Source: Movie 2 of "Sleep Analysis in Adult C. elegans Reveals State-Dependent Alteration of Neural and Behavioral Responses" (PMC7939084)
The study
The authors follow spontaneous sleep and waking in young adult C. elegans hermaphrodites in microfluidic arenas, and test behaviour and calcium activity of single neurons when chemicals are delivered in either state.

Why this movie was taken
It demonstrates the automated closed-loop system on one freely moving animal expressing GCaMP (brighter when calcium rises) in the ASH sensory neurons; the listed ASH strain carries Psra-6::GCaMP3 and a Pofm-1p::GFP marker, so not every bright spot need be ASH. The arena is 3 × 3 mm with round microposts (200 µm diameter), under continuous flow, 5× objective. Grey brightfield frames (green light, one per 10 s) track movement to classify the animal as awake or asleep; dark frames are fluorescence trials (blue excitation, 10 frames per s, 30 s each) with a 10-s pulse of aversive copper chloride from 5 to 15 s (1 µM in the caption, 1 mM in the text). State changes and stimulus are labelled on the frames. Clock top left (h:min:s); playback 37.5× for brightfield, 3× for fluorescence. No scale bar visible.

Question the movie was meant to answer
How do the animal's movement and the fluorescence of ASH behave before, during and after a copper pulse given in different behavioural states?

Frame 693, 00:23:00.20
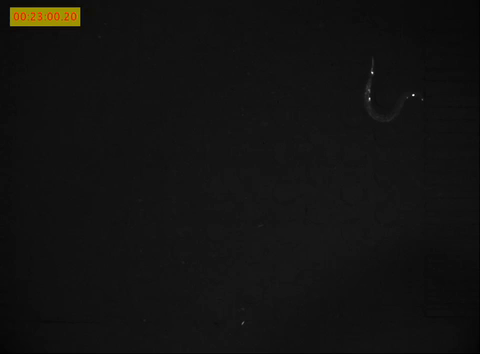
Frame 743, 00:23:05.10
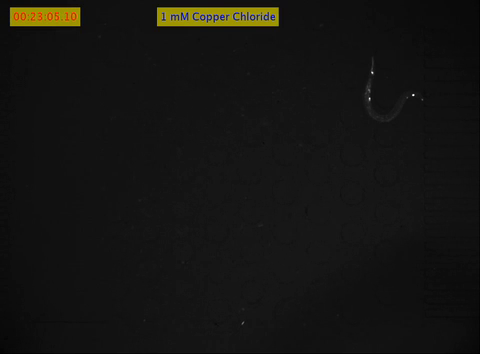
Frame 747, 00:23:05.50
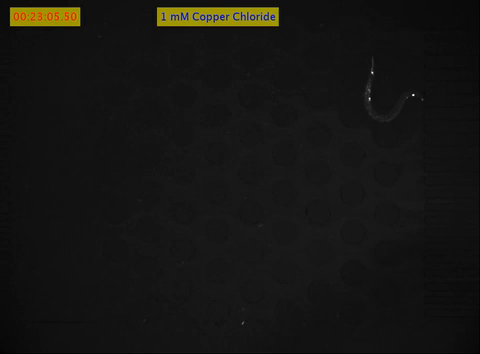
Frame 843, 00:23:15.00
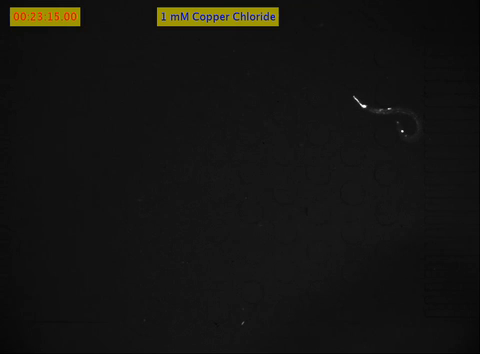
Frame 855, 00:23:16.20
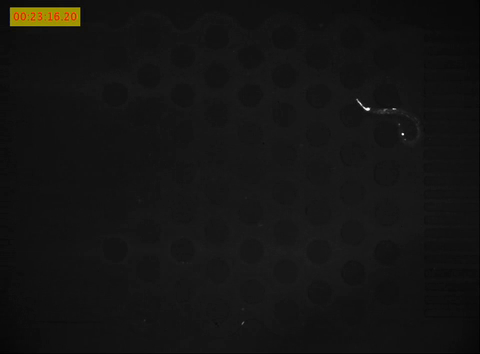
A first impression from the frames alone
Sleeping worm answers with its tail first while the nose hardly retreats. In frames: about 1.3 s after the copper label, at the moment ASH starts to brighten, the tail unhooks and swings about 250 µm in about 0.4 s while the nose barely moves; head withdrawal of about 0.3 mm then takes many seconds. The awake body instead retreats as a whole. Inference: the backward command reaches posterior A-type motor neurons promptly, but the wave is not sustained or propagated headward, so sleep may damp propagation more than initiation. The hooked tail may simply have been released from a constrained posture.

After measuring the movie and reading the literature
Sleeping worm's sudden tail swing undoes earlier sagging
In the one sleep trial filmed, the worm's tail swung before its head withdrew, but the swing put the body back on the line where it had lain two minutes earlier, before it slowly sagged against a wall, and the backward bend did then reach the front of the body, only slowly.

What is missing comes first. There is one sleep trial and one awake trial of one animal; no flow-only pulse, no sleeper away from the comb, and no motor-neuron or muscle signal. The other movie cannot help. Cause and mechanism are untested.

A worm that retreats from a noxious chemical bends from the tail forwards and slides backwards. The first reader saw this sleeping worm's tail move before its head withdrew, and proposed that sleep lets the backward command reach the rear but stops the wave going headward.

The observation holds in 1 of 1 sleep trials. The tail spot moved 238 µm by frame 761 while the ASH cell moved 34 µm, sideways; ASH brightened in the same frames, and head withdrawal took until about 15 s to reach 0.29 mm. The awake worm retreated about 0.5 mm in 1.6 s. A 1-pixel head twitch one frame before the tail counts slightly against 'tail first'.

The interpretation does not hold. The bend did move headward: the midbody inflection went from 0.75 to 0.33 body length and the anterior bend peak from 0.59 to 0.11. It was slow, 0.03-0.05 body lengths per second after the swing against 0.36-0.5 awake. That slow rate equals the retreat rate, so it says the worm backed up slowly, not why; the comb behind its tail may have hindered it.

The fast swing has a plainer reading. In the two minutes before the pulse the body sagged out of shape against posts and comb. The swing returned it to within about 1 pixel (4-11 µm) of where it lay at frame 589, although it lay 23-118 µm from the last pre-trial position; frames 573 and 581, before 589, do not match. It then held for about 0.8 s. The source paper describes sleepers relaxing passively onto posts under flow, here 15 mm/s toward the comb.

Whether the return was passive recoil or muscles regaining tone is not known. Movement began 0.8 s after the flow change, with ASH activity, which suggests a neural trigger; deeper rear bending suggests some active contraction. Worms also retrace their own path when backing, so an ordinary tail-initiated reversal (PMC5780044; awake bends) remains the main rival.

The paper reports delayed, shortened reversals and reduced, late AVA activity in sleep, but I found no body kinematics (Figs 1, 6, 7, 8 opened). No paper on tail-first arousal was found. What is left as new is one trial's kinematics.

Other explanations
1. First reader: command reaches posterior A-type motor neurons, wave not sustained or propagated headward (about 5%). For: tail moves most, at ASH onset. Against: bend reaches the front in 1 of 1 trial. No motor neuron imaged.

2. Ordinary tail-initiated reversal with a strong first tail bend, backing along its own earlier path, wall irrelevant (about 15%). For: awake bends also start at the tail; PMC5780044; posterior bend deepens. Against: the snap-and-hold and sideways shift of 137 µm rear, 39 µm middle. It is only partly separable from the best explanation.

3. Flow does it (about 5%). For: flow is 15 mm/s toward the comb (Fig. 6A) and sleepers rest passively on posts (Fig. 1E); it may well cause the sag. Against as the trigger: no movement during the flash; at pulse-off, sampled tail steps were no more than about 2 µm, a weak control because the tail was then free. Flow-only pulse missing.

4. Spontaneous waking, blue light or a flip (about 5%): about 6 s of blue light passed without movement; not excludable with one trial.

5. Tracking artefact: rejected; visible by eye and in raw landmarks.

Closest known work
Nearest: PMC7939084 (source, opened). Same: slow, weakened reversal in sleep with reduced AVA; sleepers relax onto posts. Left as new: only the along-body kinematics of one trial.

PMC5780044 (opened, selected passages). Same: reversal waves run tail to head, many tail-initiated; slow backward movement without premotor input; AVA potentiates A-type motor neurons. Differs: awake ablated animals, no sleep or copper.

PMC4099128 (opened, selected passages). Same: sleep bends held and slowly relaxing, abrupt flips. Differs: larval lethargus, no wall or stimulus.

PMC6736843 (opened, selected passages). Same: posture held while motor rhythm is suppressed. Differs: optogenetic RIS stop, no tail-first arousal.

PMC7057961 (opened, selected passages). Same: brief movement on arousal; body-region order not found.

Searches 18, 19, 22-24, 26, 27 returned no report of tail-first arousal from sleep.

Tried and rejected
First midline run gave no output; rerun smaller. Midlines at 745-747 (sleep) and 233 (awake) are corrupted by the flow flash, and several awake pre-stimulus midlines flip ends; ignored. Nearest-peak multi-spot tracking swapped tail identities; replaced by a brightest-spot link checked by eye. Midline-end steps of 20-30 µm are end-finding noise. My first return-to-position test used only four columns; repeated on the whole body against 15 brightfield frames, with non-matching frames as contrast. Treating the slow bend shift as independent proof of an active wave was dropped, because it equals the retreat rate. Head-versus-tail order at 0.2 s is undecidable.

